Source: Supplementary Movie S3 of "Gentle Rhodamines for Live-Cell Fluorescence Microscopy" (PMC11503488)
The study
The authors attach cyclooctatetraene (COT), a triplet-state quencher, to rhodamine dyes and test in vitro and in live cells whether this changes the light-induced damage the dyes cause. COT dyes are named GR; the comparison dyes without COT are SiRM and the MaP dyes.

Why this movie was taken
It tests three dyes used together during long imaging of primary cells. Live primary rat hippocampal neurons express CalR-HaloTag7-KDEL, which places HaloTag7 in the endoplasmic reticulum. Red is mitochondria, cyan/blue is endoplasmic reticulum (HaloTag dye) and green is DNA. Left panel: SiRM, MaP618-HTL and MaP555-DNA. Right panel: GR650-mito, GR618-HTL and GR555-DNA. Confocal time-lapse of 150 frames; the printed clock reads 03:43:30 (h:min:s) at frame 150, so about 90 s per frame if it starts at zero. Scale bar 50 µm. The file opens with a title card; the file may repeat some frames.

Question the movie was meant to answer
How do the labelled neurons and the three signals look over several hours of repeated imaging, and do the two dye sets differ?

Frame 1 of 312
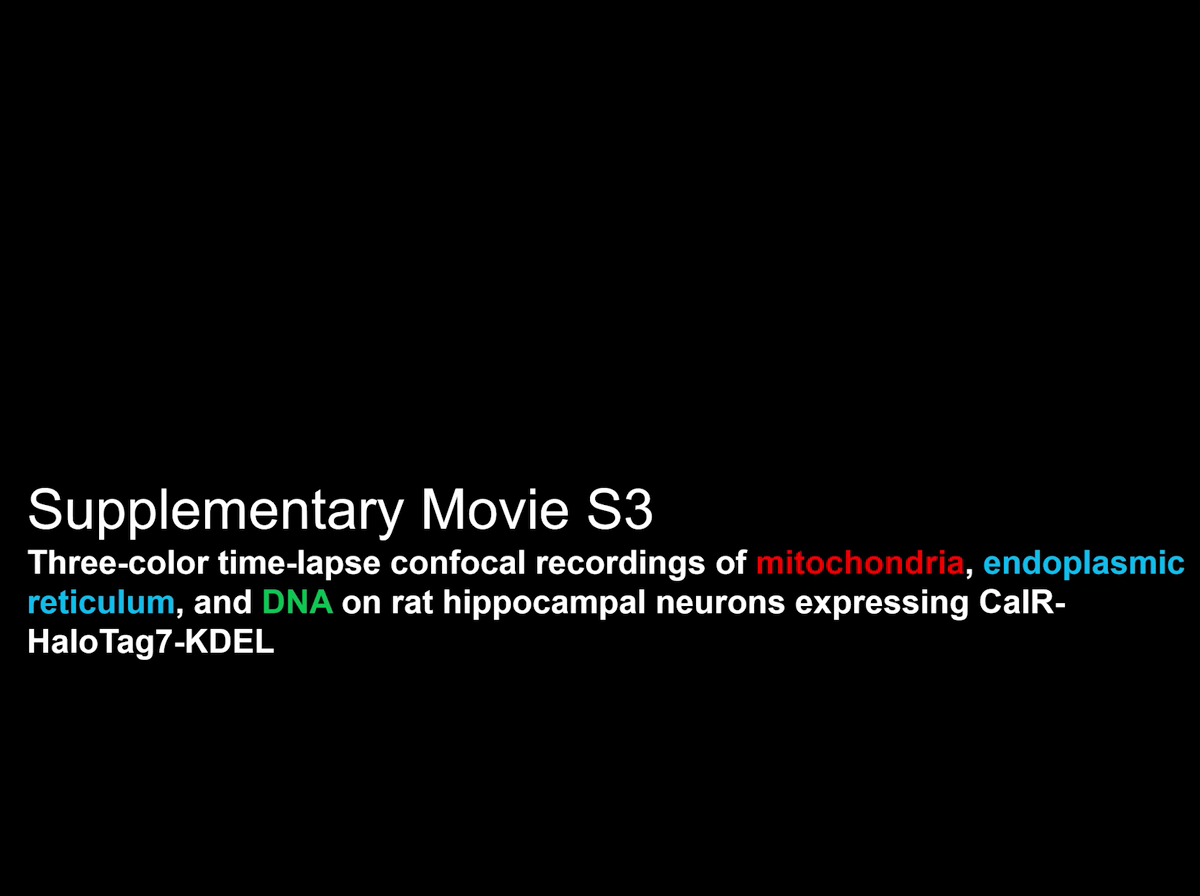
Hippocampal neurons are long-lived, postmitotic cells that depend heavily on mitochondrial respiration, so they make a demanding test of light damage. Their mitochondria hold a membrane potential across the inner membrane, make ATP and buffer calcium. The endoplasmic reticulum runs as one continuous network from the soma into the neurites, storing calcium and folding proteins; here the KDEL sequence retains HaloTag7 in its lumen, where the tag binds its dye covalently. The DNA dye marks nuclei, including those of any glia in the culture.

Each excited dye can cross into a long-lived triplet state and pass energy to oxygen. The resulting singlet oxygen travels only a short distance before reacting, so damage should begin in the labelled organelle, with mitochondria probably the most vulnerable. COT is meant to drain the triplet before that happens. If it does, neurons carrying GR dyes should keep their mitochondrial shape, ER network and nuclei longer than those carrying SiRM and MaP dyes. Mitochondrial dye could also redistribute if the membrane potential falls, so a changed signal need not be bleaching.

This frame is only the title card, naming the three labelled compartments. No neuron is visible yet, so the cells' starting health cannot be judged.

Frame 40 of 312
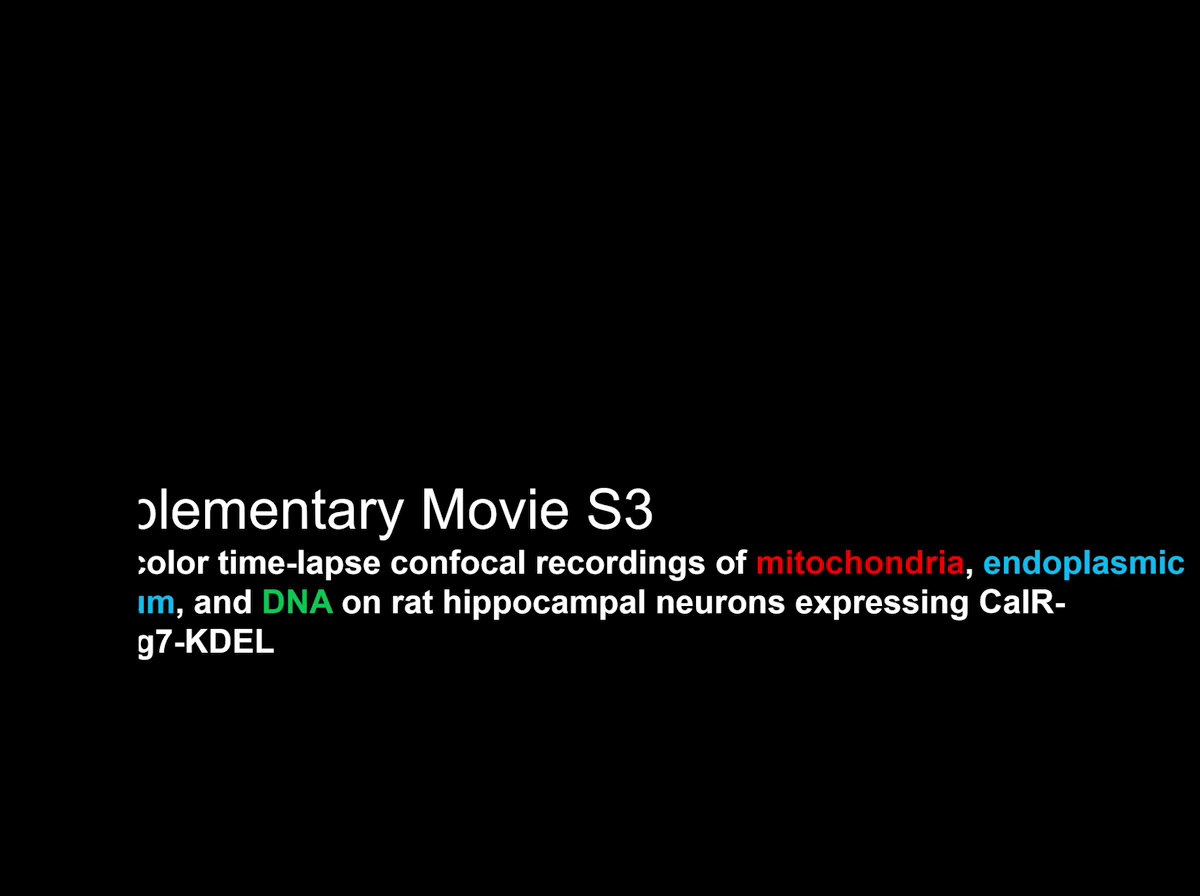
The neurons have still not appeared: the title card is only being wiped away, so this interval holds no biological time and tells us nothing about either dye set. Light dose and damage in the cells should be counted from the first frame with a running clock, not from the start of the file.

When the cells do appear, their first images set the baseline for everything later. Healthy hippocampal neurons would be expected to show separate, often elongated mitochondria in soma and neurites, ER filling the soma and continuing into the processes, and smooth nuclei with even chromatin. If the two cultures already differ then in cell density, HaloTag7 expression or dye loading, a later difference between them could partly reflect that rather than triplet quenching by COT.

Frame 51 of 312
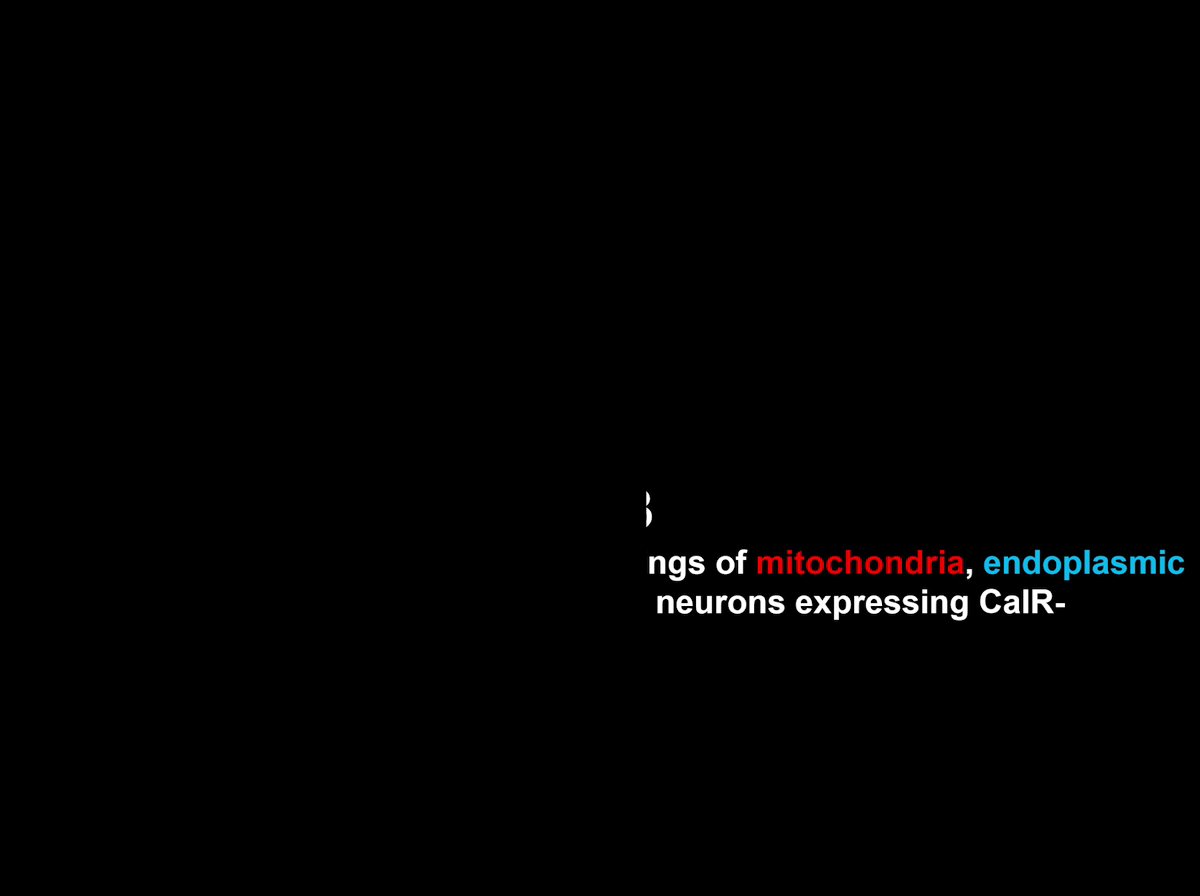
No neuron is in view yet; the title card is still being wiped away, so this interval adds no biological time and no evidence about how either dye set affects the cells.

One point is worth settling before the cells appear. The three dyes report on different things, so they need not fail together. The HaloTag dye is covalently bound in the ER lumen, so its loss would mean bleaching, protein turnover or a ruptured cell. The DNA dye binds reversibly, so nuclear signal could rise if a dying neuron condenses its chromatin or becomes leakier to dye. The mitochondrial dye probably depends at least partly on membrane potential for its retention. If phototoxicity occurs, a plausible order is mitochondrial rounding or dye release first, then ER fragmentation and neurite beading, then nuclear shrinkage. Simple bleaching would instead dim a signal while leaving the organelle's shape intact.

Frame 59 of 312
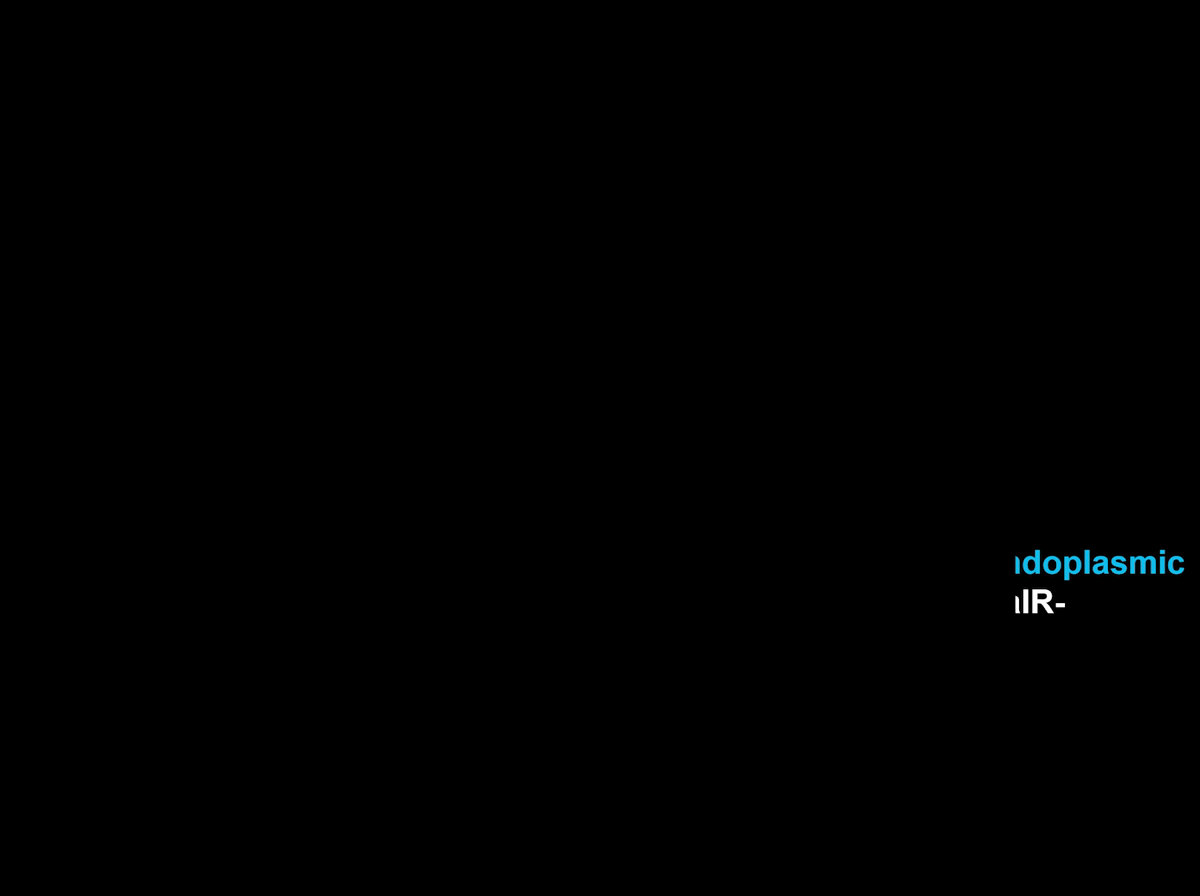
The neurons are still out of view: the last of the title card is being cleared, so no biological time has passed and neither dye set has been tested yet.

The three labelled organelles sit in the same cell, so damage in one need not stay there. In other cells, ER and mitochondria meet at contact sites where calcium passes between them. Oxidised ER could therefore leak calcium and overload nearby mitochondria, and failing mitochondria could starve the ER calcium pumps of ATP. If neurons do deteriorate later, this movie alone probably could not say which of the three dyes started it, because the two panels differ in all three at once. Cells in the same field that lack HaloTag7 expression would be a partial internal comparison, since they should retain little of the ER dye.

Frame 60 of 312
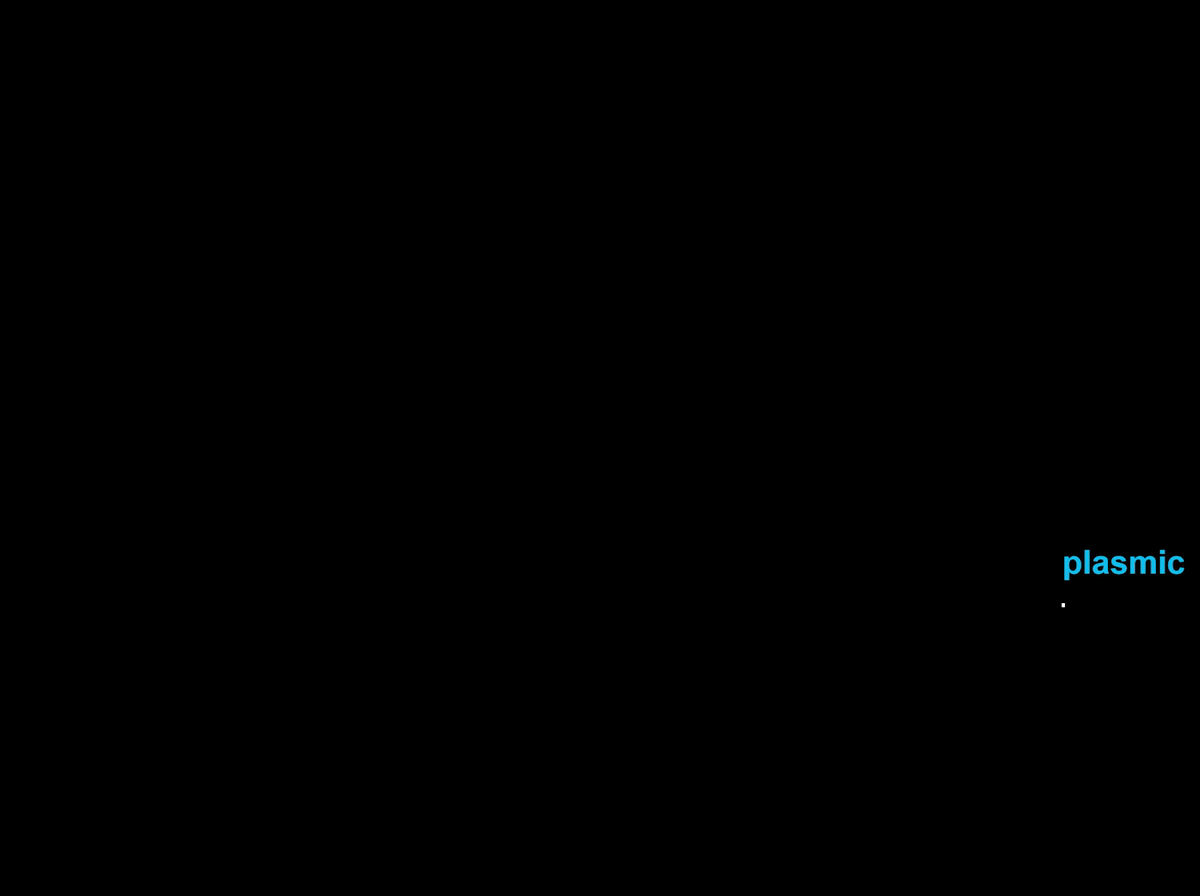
The neurons are still not in view: only the last letters of the title card remain, so the system shows no change and neither dye set has yet been tested.

One more feature of the cells will matter once imaging starts. Neurons can repair some light damage between exposures: in other work, glutathione and peroxiredoxins remove peroxides that follow from oxidation, and damaged mitochondria can be fused, divided or cleared by mitophagy. Singlet oxygen itself mostly reacts before such enzymes could intercept it. With about 90 s between images, injury would therefore probably build up only where oxidation outpaces repair. That could give a long quiet period followed by a fairly abrupt collapse, rather than a steady decline, so apparently healthy early frames would not by themselves show that a dye set is harmless.

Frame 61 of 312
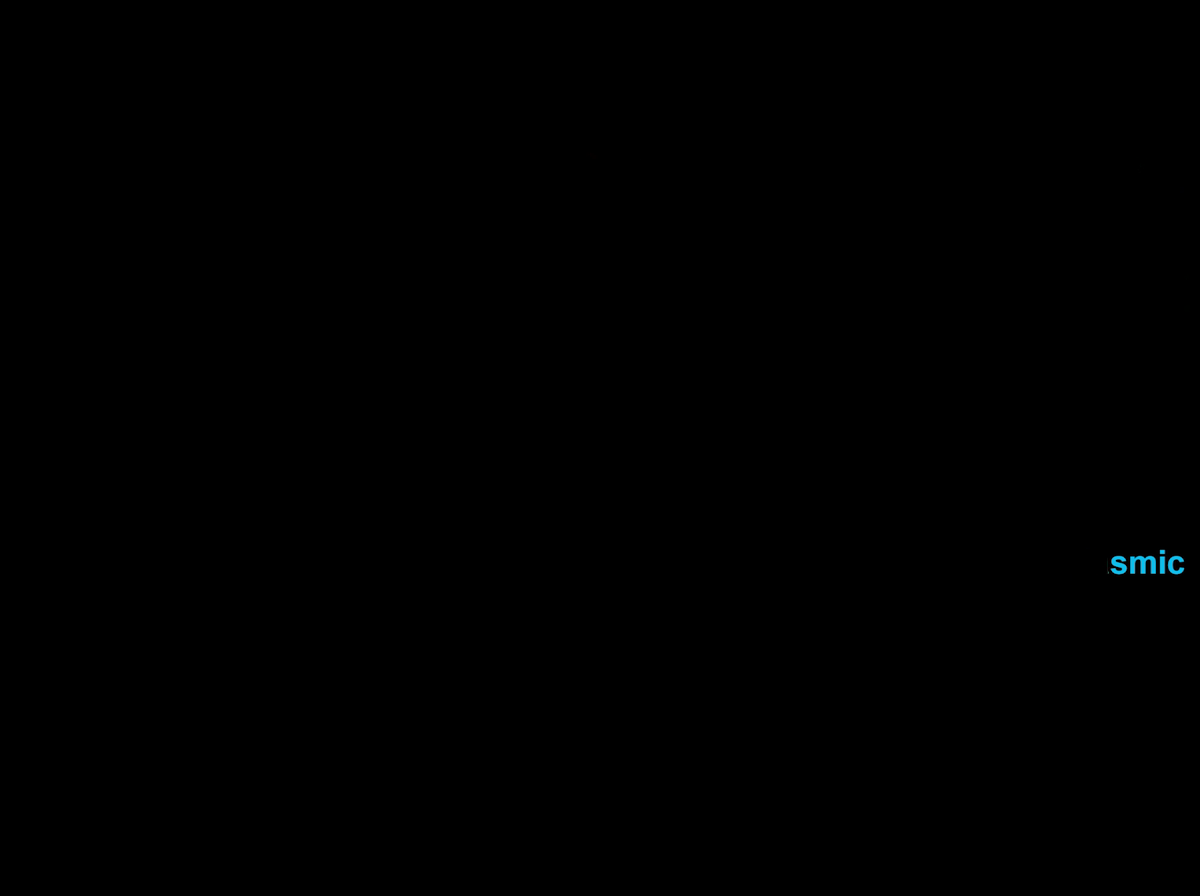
The neurons remain out of view while the title card clears, so nothing biological has changed and the two dye sets are still untested.

When the cells appear, signal strength alone should not be read as health. COT could alter how well a dye crosses membranes or accumulates in mitochondria, as well as its triplet state, so the two sets may start at different brightness in equally healthy neurons. Each culture is therefore best compared with its own first image. The most telling signs would be structural: whether mitochondria keep their shape, the ER stays continuous into the neurites, and nuclei keep their size and texture.

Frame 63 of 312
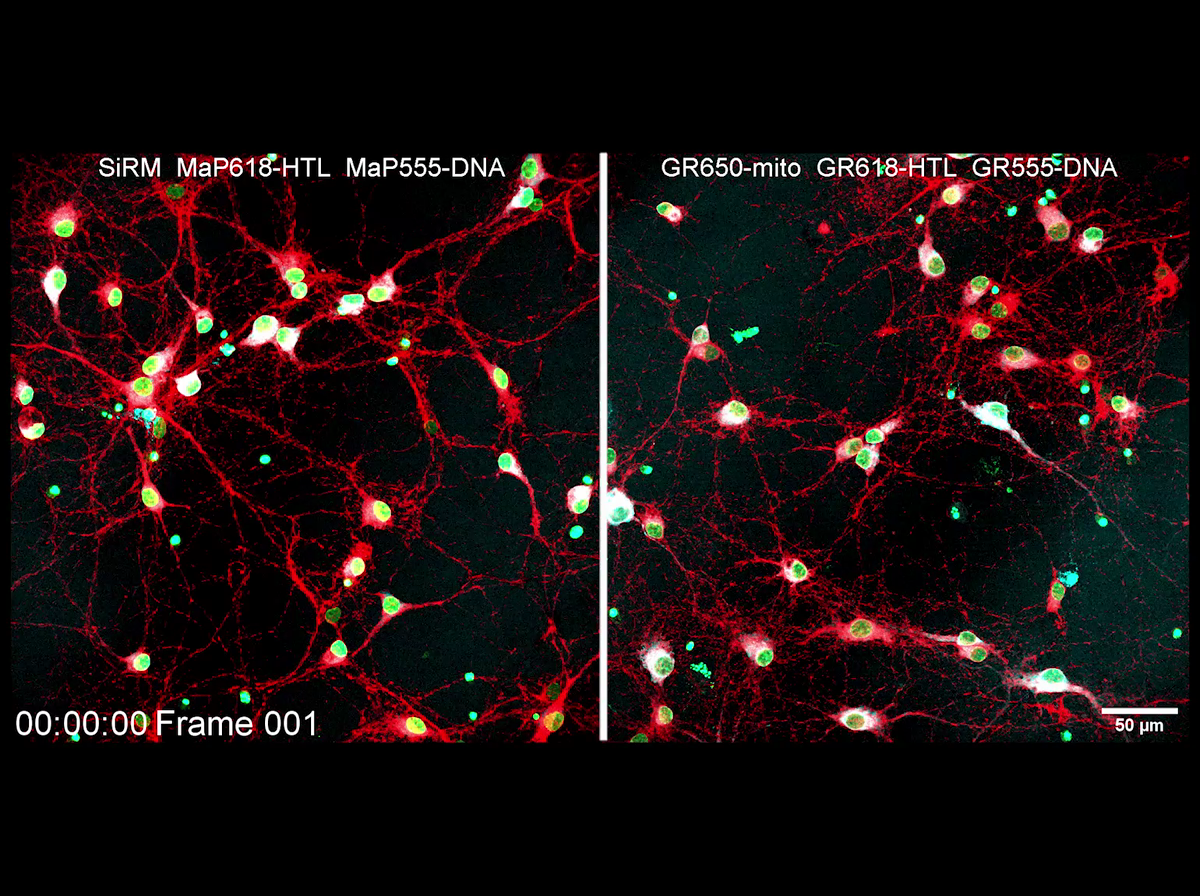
At time zero, both cultures contain living, well-spread neurons with energised-looking mitochondria, so the comparison starts from broadly similar health. Mitochondria crowd the somata and line the branching neurites, showing as separate short rods in the finest processes, as expected where motors distribute them to supply ATP and buffer calcium locally. The HaloTag dye fills some somata and proximal processes strongly and others weakly, probably because HaloTag7 expression varies from cell to cell; these neurons therefore carry different ER dye loads and perhaps different photochemical risk. Most neuronal nuclei are smooth ovals with textured chromatin.

Both fields also hold small, compact, DNA-bright bodies with no mitochondrial signal around them. They are probably condensed nuclei or debris from cells that died in culture before imaging, so they should not be counted as light damage. The SiRM culture has thicker mitochondria-filled neurite bundles, a difference that cannot be phototoxicity built up over the time-lapse.

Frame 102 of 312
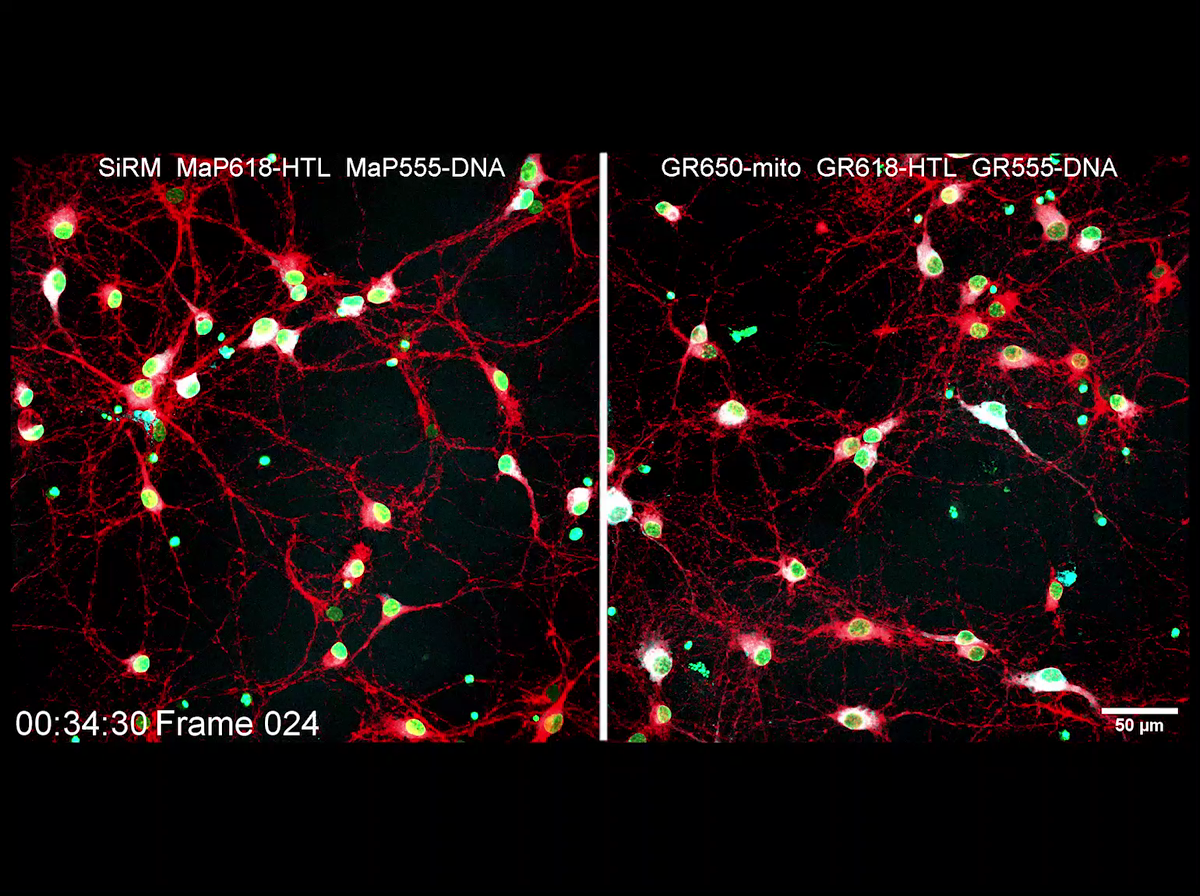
Both cultures hold steady through the first half hour: after 24 exposures, neither dye set has caused widespread structural damage. Mitochondria still crowd the somata and line the same neurite branches in the SiRM and GR650-mito neurons, with no general swelling or dye release, so most probably keep their membrane potential. Nuclei keep their oval outlines and texture, with one exception: beside a GR soma, a dim and nearly even nucleus resolves into separate DNA-bright clumps by about 00:20, while its cell keeps its mitochondria. Chromatin clustering or a small focus change could explain this; in other work, strong stimulation clusters chromatin reversibly in hippocampal neurons (PMC6062868).

The neuron with strong HaloTag dye in the GR culture is informative because its ER load is high, yet its soma stays full and its long process remains continuous. The HaloTag-channel haze between cells falls by about half in the GR culture but rises slightly in the SiRM culture; this is probably unbound dye or uneven background, not ER leaking from neurons.

This stability fits antioxidant defences coping with a low light dose, but it cannot yet show any benefit from COT, since the comparison neurons look equally intact.

